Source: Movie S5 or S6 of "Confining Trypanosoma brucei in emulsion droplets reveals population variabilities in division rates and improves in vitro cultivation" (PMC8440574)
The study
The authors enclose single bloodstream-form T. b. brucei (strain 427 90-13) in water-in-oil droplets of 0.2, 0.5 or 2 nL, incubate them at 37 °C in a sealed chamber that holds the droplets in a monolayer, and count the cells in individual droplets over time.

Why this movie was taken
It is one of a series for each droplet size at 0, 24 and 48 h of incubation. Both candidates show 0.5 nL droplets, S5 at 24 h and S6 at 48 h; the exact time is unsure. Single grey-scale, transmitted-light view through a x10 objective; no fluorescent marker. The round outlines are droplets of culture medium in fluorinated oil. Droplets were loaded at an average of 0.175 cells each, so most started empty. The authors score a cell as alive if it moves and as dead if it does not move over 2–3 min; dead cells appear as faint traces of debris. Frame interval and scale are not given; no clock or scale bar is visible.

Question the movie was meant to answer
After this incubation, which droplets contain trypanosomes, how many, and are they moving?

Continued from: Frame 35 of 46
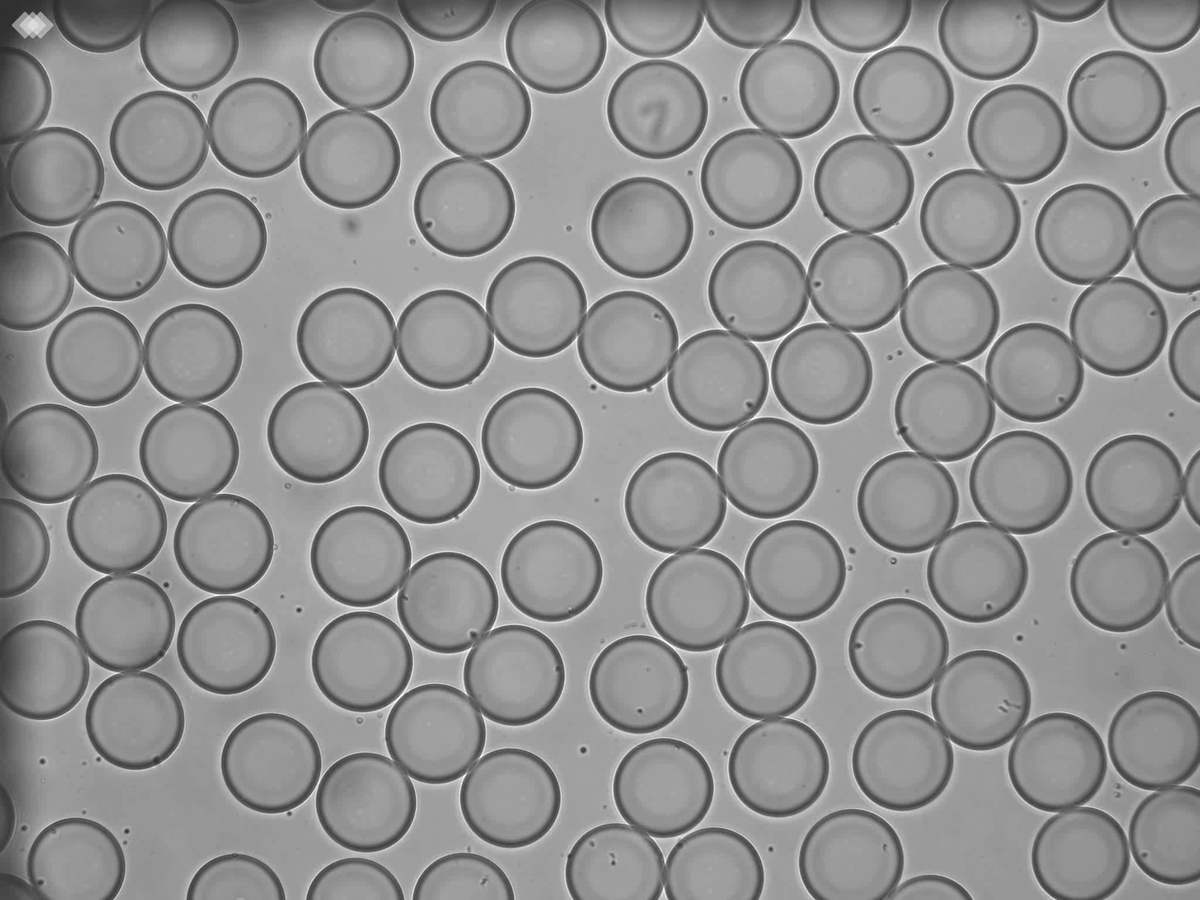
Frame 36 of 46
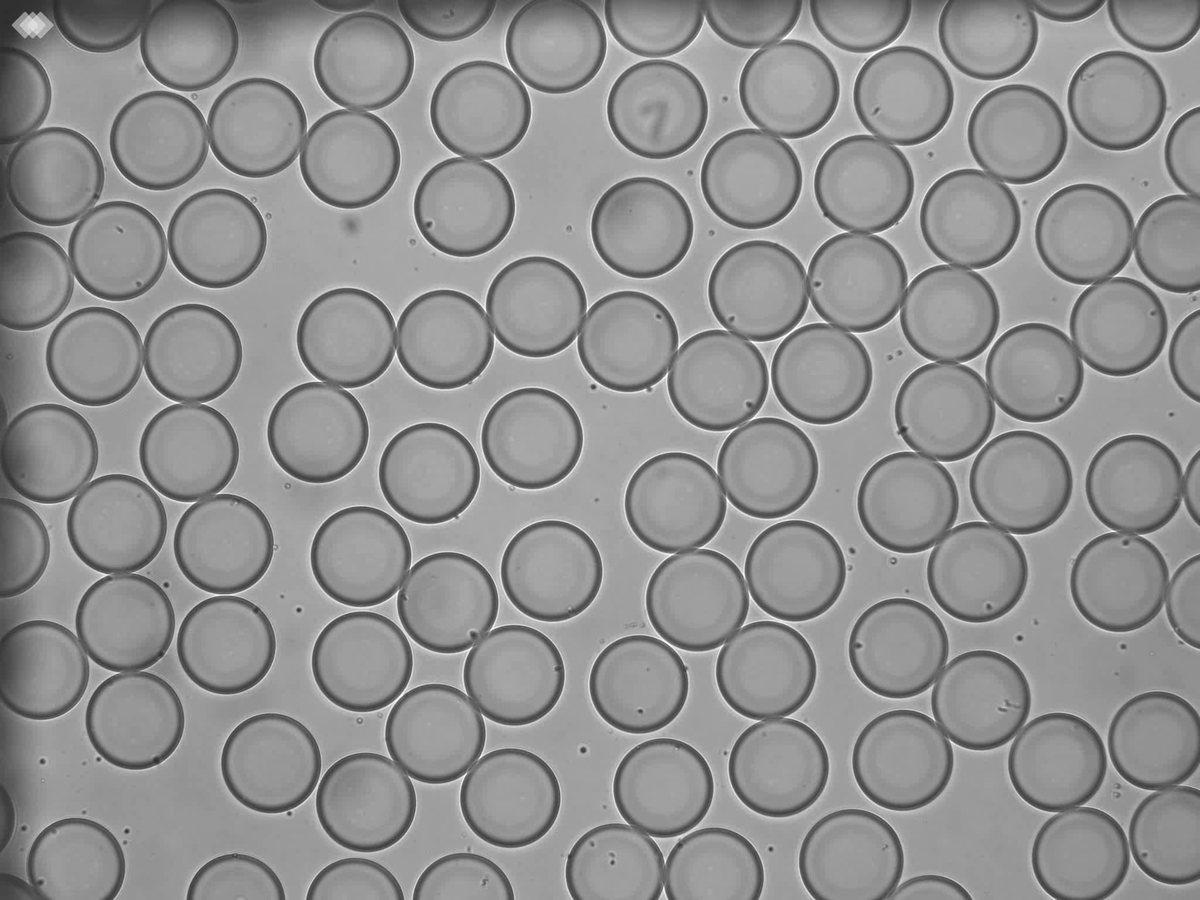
The trypanosomes change posture even over this single step. The upper-right cell swings from nearly flat to a steep slant, turning by about 40°, and the left-hand cell turns by about 15° the other way. In the lower-right droplet the shorter body swings flatter while the inner end of the longer one bends up more sharply, so the two again move independently. The middle bottom-edge cell keeps its two-lobed outline almost unchanged, which over one step says nothing about whether it is alive. Specks in the oil and at the rims hold their form, so these turns belong to the cells and fit beating flagella.

The centre-left cell stays pressed against its droplet's left rim with a slightly altered outline. The other left and centre-left droplets again show no swimming cell. Faint pale dots lie inside many of these droplets, more than sparse loading would predict for founders, so most are probably material in the medium or optical texture rather than remains of dead trypanosomes. No growth, division or death is visible.

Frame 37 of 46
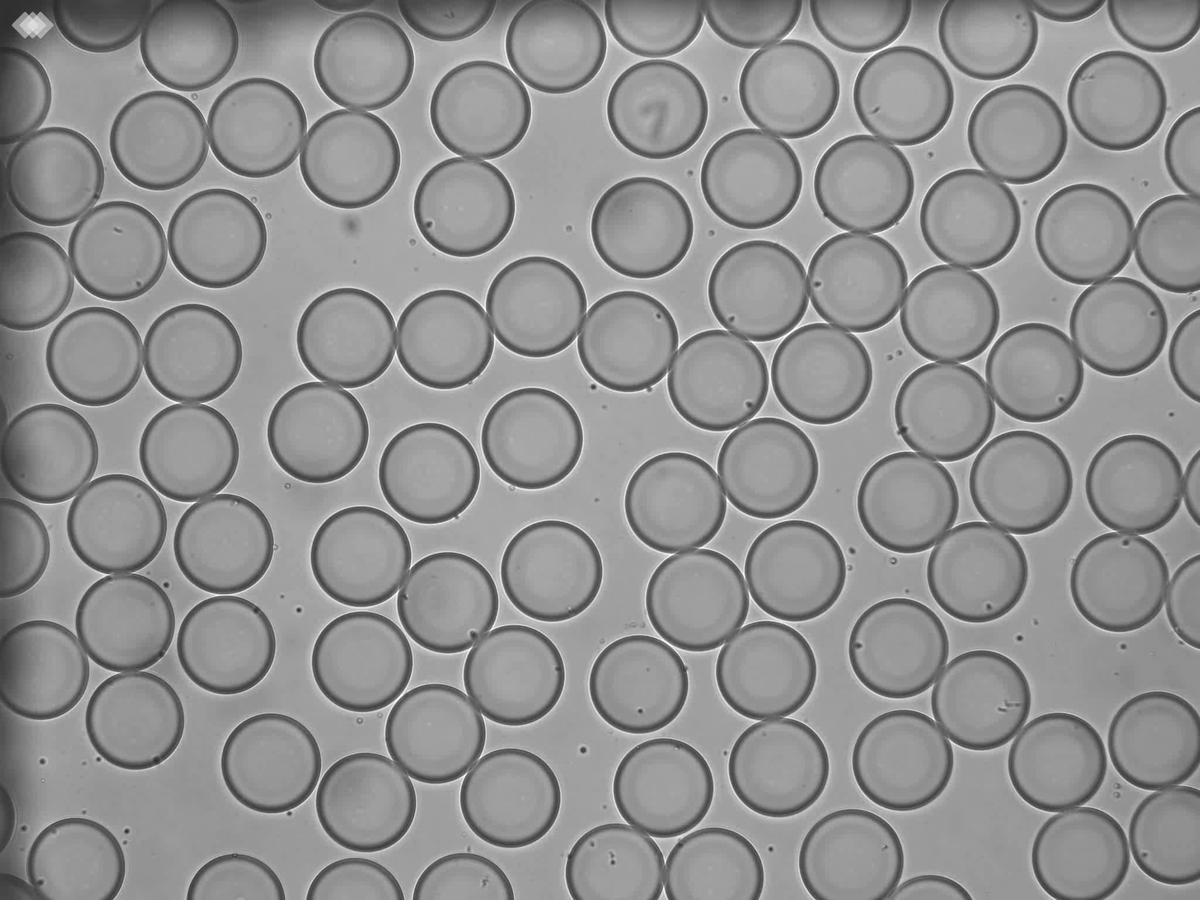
The trypanosomes go on turning by small amounts in this step. The upper-right cell tips back a little flatter at the same spot after its last swing, and the left-hand cell also turns slightly flatter, while the rim specks in the droplets below keep their form. Beating flagella that turn the slender bodies back and forth would produce this.

In the lower-right droplet the longer body now runs straight to the rim with its inner end turned up sharply, and the shorter one lies flat beside it. Their gap persists, so the sharp bend is another passing posture of one cell next to a second, not a step in division. The middle bottom-edge cell stays two-lobed, and the lower-central cell remains a dark dot, probably still end-on.

The droplets between the upper-right cell and the central-right cluster still show no swimming cell, which fits sparse loading, although a faint dead founder could be missed.

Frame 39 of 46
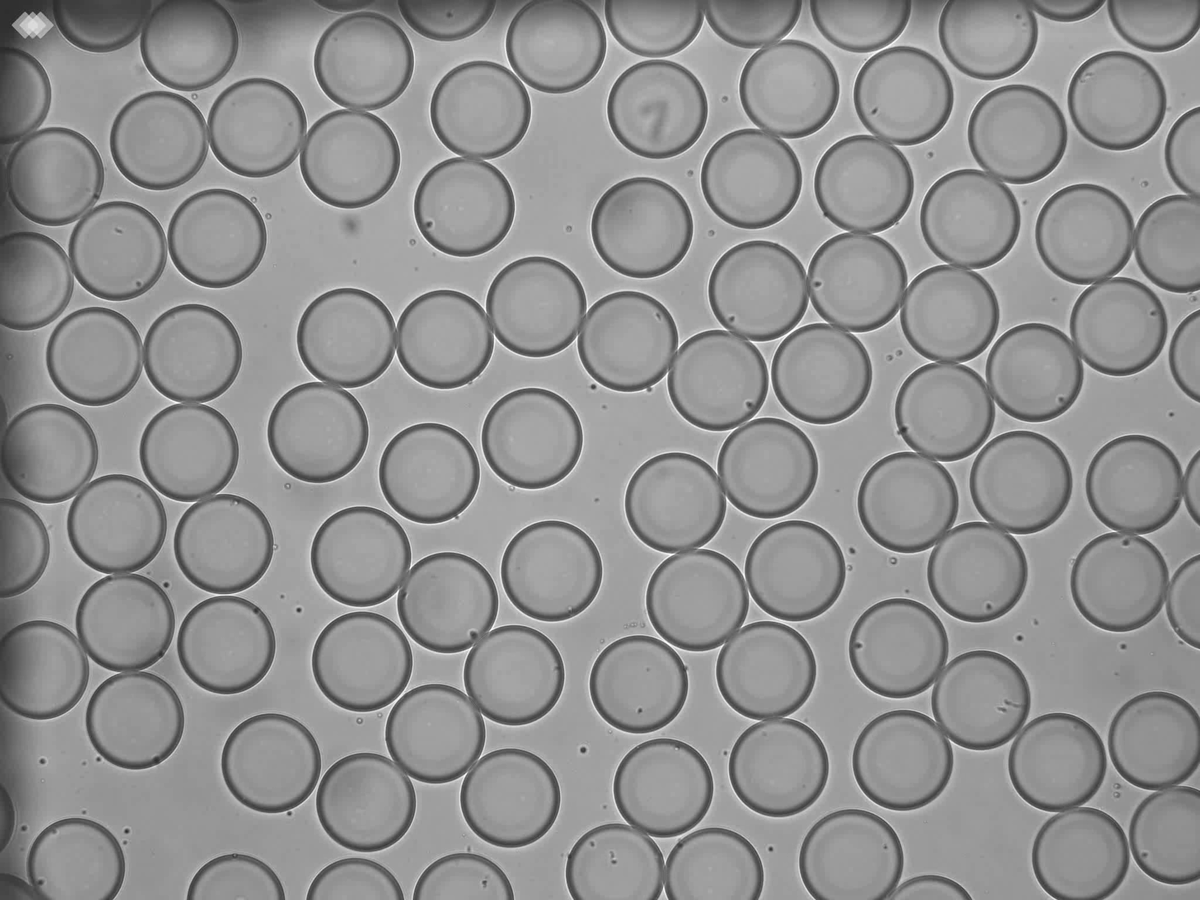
The trypanosomes are still changing posture. The upper-right cell first lies flatter and then shortens to its most compact and darkest outline so far, as a slender body would when it tips end-on to the viewer; this is a change of angle, not fading or death. In the lower-right droplet the longer body relaxes from a sharp step to a gentler slant while the shorter one lies beside it, so the sharp bend was indeed a passing posture and the two stay apart. In the top-edge droplet the two dark marks merge into one spot, as if that cell, too, were seen end-on.

The droplets between these cells and the central chain show no swimming cell. One of them, in the upper part of this group, contains a dark, slightly elongated mark at its rim that keeps its angle and shape while the cells flex. It is probably a particle, although an immobile trypanosome is not excluded. No growth or completed division is visible.

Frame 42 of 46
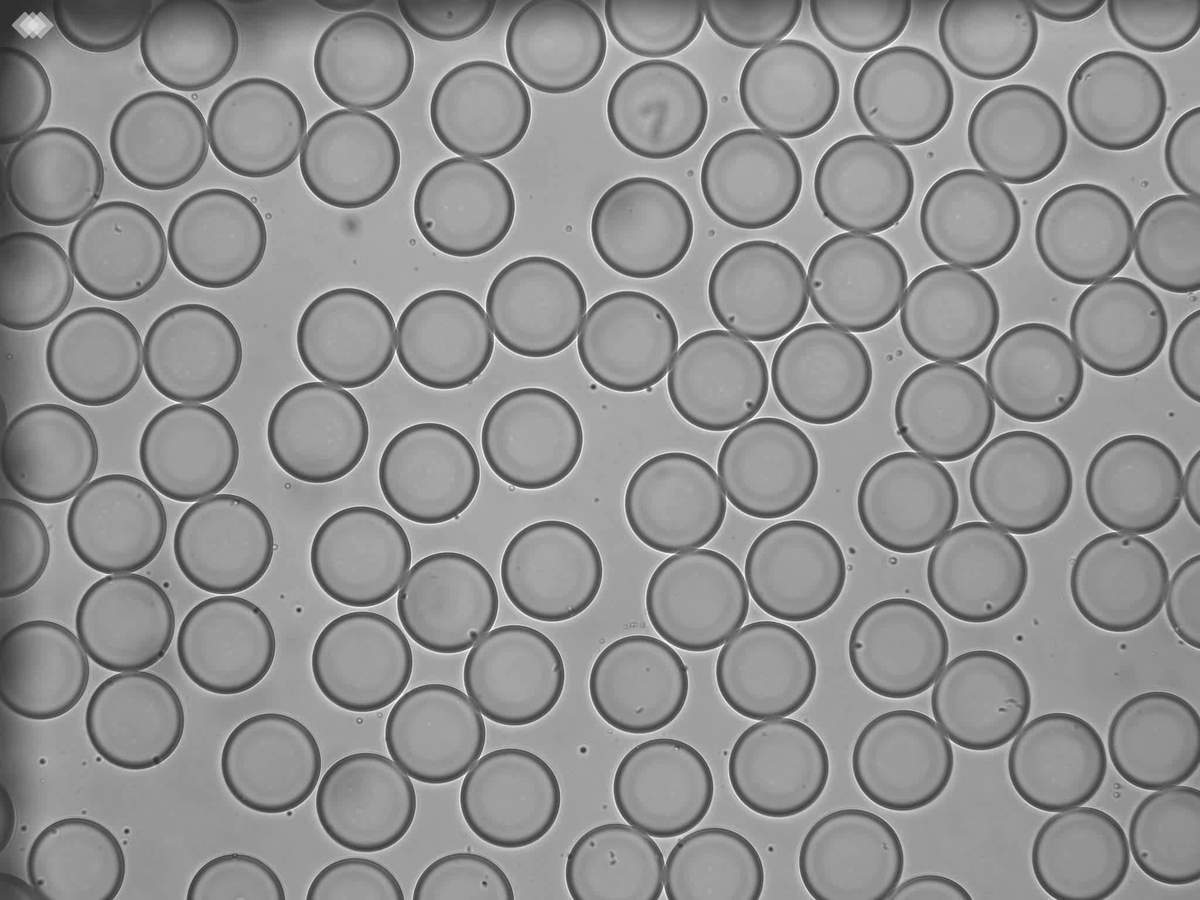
The lower-central trypanosome, which had looked like a small dark dot for many frames, opens into a paler, slanted rod at the same spot. A particle would not do this; a slender cell that had been pointing end-on and is now turned side-on by its beating flagellum would. Its paleness comes from the same change, because a body lying flat absorbs and scatters less along the view than one seen down its length.

The upper-right cell also lengthens from its compact, dark form back to a slanted rod, reversing its last change. The left-hand cell turns into a hook. In the lower-right droplet the longer body arches while the shorter one stays flat, with a clear gap between them, so two cells can be counted with fair confidence. The middle bottom-edge cell changes little, and the central-chain cell arches briefly and closes again.

The central-right droplets again show no swimming cell, and their dark rim specks keep their shape and place. No cell crosses its droplet and no division is completed; these few frames are far too short to judge lineage growth.

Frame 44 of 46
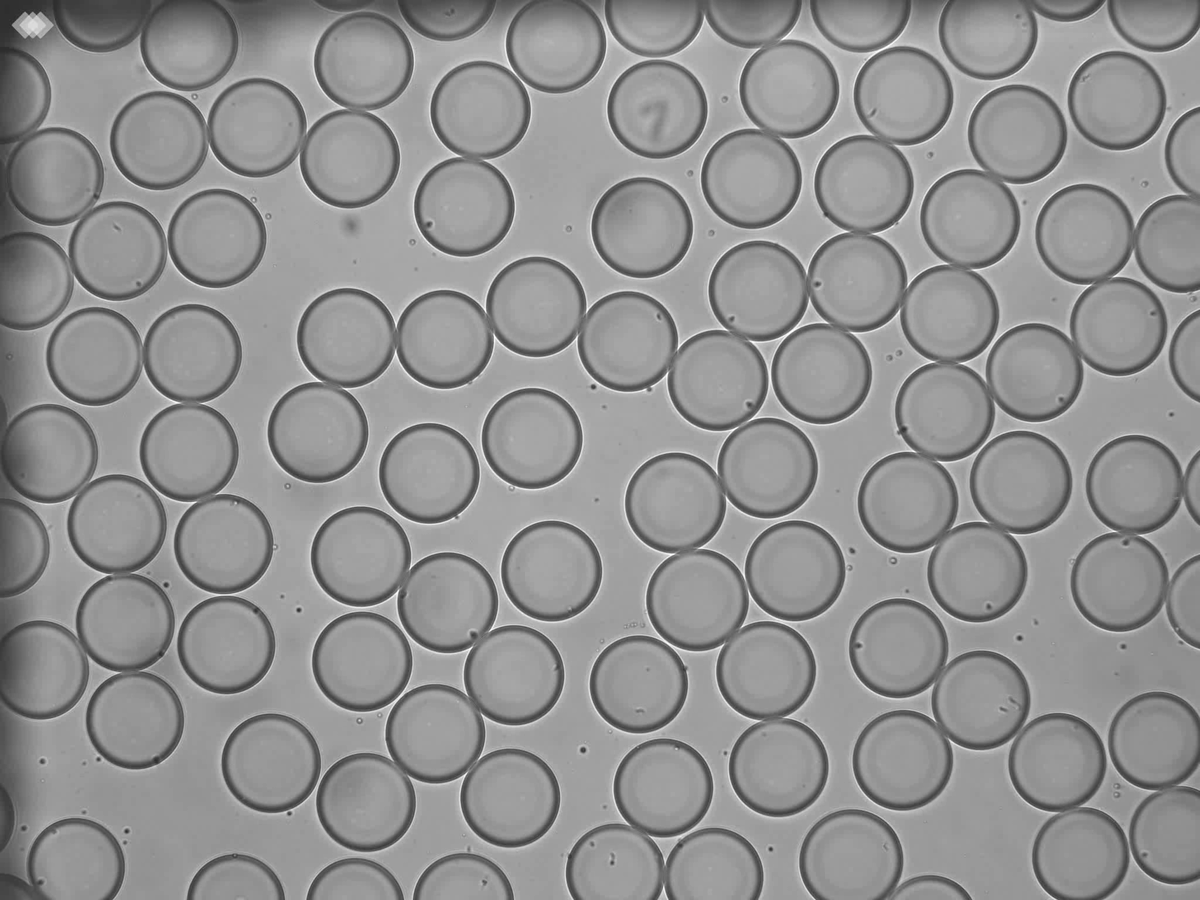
The lower-central trypanosome keeps flexing now that it lies side-on. Its body goes from a slanted rod to a flatter form and then to a shallow arc at nearly the same spot, while specks in the same droplet and at neighbouring rims keep their shape. Flagellar beating that rolls and bends a slender body explains this, and its pale look reflects its side-on posture rather than death.

In the lower-right droplet the longer body swings from an arch to a steep slant, widening the gap from the shorter one, whose angle hardly changes. This supports two cells, perhaps sisters from a recent division or two founders loaded together; the frames cannot tell which. The left-hand cell opens from a hook into a slanted rod. The upper-right cell keeps its slant but now lies close against the rim of its droplet, having moved there slowly. The middle bottom-edge cell changes little.

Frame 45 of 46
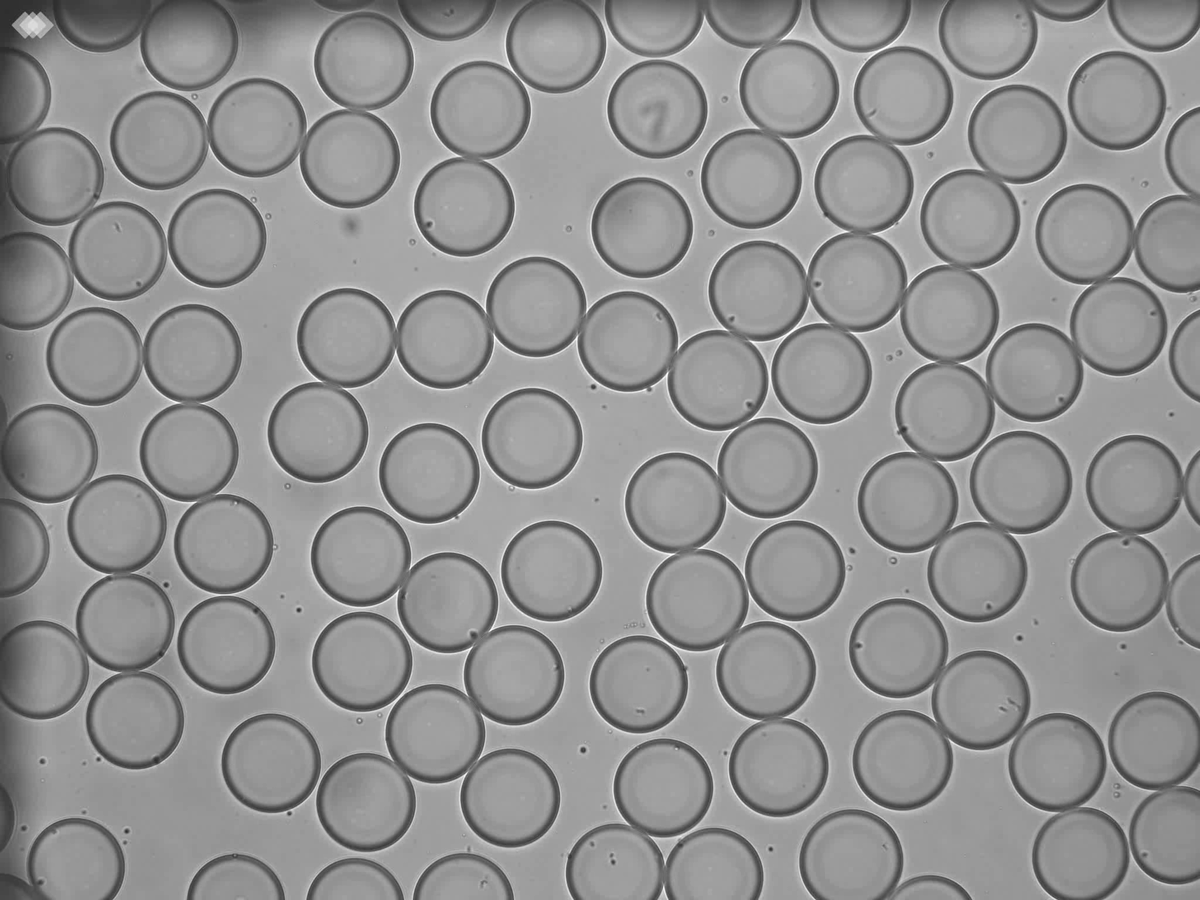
The trypanosomes are still moving over this single step. The left-hand cell swings from a slanted rod to a steeper, bent form, turning by about 35°, and the lower-central cell passes from a shallow arc to a kinked, slightly longer outline. In the lower-right droplet the longer body flattens a little and stays apart from the shorter one. The central-chain cell changes only slightly, and the middle bottom-edge cell's upper lobe rounds up. Specks in the oil keep their form, so beating flagella remain the best explanation.

Slow travel also shows when positions are compared with the first frames. The left-hand and upper-right cells have each moved about 14 µm, if the droplets are spheres of 0.5 nL, and the upper-right cell now touches its rim. That is about a seventh of a droplet's width, so the cells do swim, but with little net progress. The droplets around the central-chain cell contain only fixed rim specks, consistent with having started empty. No cell crosses its droplet, and no division or death is visible.

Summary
Each droplet is a closed half-nanolitre culture in which a founder must live and divide on a fixed nutrient supply amid its own waste. A single cell there already equals about two million per millilitre. The movie has no clock, so its events can be placed only by frame.

Most of the roughly one hundred droplets are empty throughout. At least eleven hold cell-sized bodies that bend, turn or change length from the first frames on, while rim and oil specks keep their form, so beating flagella explain the changes. Several cells look like dots when end-on and open into rods later, as the lower-central one does at frames 20–22 and 41–45. The lower-right strokes resolve into two separate bodies from about frame 15. Movement is mostly reorientation, with slow travel: the left-hand and upper-right cells each shift about 14 µm, and the centre-left cell reaches its rim by about frame 28. I saw no completed division, definite death or crowded droplet.

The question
Eleven droplets very probably contain living, moving trypanosomes: left-hand, upper-right, far upper-right, central-chain, centre-left, lower-central, lower-right, the middle and left bottom-edge droplets, one near the bottom edge right of centre, and the one cut by the top edge. A twelfth, just below and right of the centre-left one, is likely, because a bump on its rim changes shape. That is about one in eight, near the 16% expected from loading at 0.175.

Most hold one cell. The lower-right one holds two, and the far upper-right and top-edge ones may. These are minimum counts, because cells at rims or out of focus could be missed.

The stated 24 or 48 h is doubtful. Two companion movies show the same droplets: in one, the occupied droplets hold about two to eight cells, mostly moving; in the other, most bodies are still and only about four droplets show a moving cell. The natural order puts this movie first, so it is probably the start of incubation. That is an inference, as no label confirms it.

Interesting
First, the cells turn constantly yet hardly travel. In culture medium only about a quarter of bloodstream forms swim persistently, and the rest tumble (PMC3499580), so this need not mean poor health. Contact with the droplet surface may also hold them. I am sure of the pattern but not of its cause; faster imaging with thicker medium or other surfactants could separate these.

Second, if the order above is right, single founders gave about two to eight visible cells in a day. For an average near five, that is roughly one division every 10 h, slower than the 7.3 h known for this strain in bulk (PMC6245841), and lineages differ widely. Lag, uneven division rates, deaths or missed cells could explain it. Tracking each droplet every hour would tell.

Third, most bodies are still in the presumed last movie. Cells of this strain use about 0.12 pmol of glucose per hour (from PMC6245841). If the medium holds about 25 mM, one droplet contains roughly 100 cell-hours of glucose, which such a lineage would use up between one and two days. Waste or acid could act first. Testing richer or buffered medium, with a viability dye, would separate these; confidence is low.

Fourth, the two lower-right cells could be sisters or two founders loaded together. Loading at 0.175 predicts about one doubly loaded droplet per hundred, so neither can be dismissed. Imaging from the moment of encapsulation, with a DNA stain, would settle it.

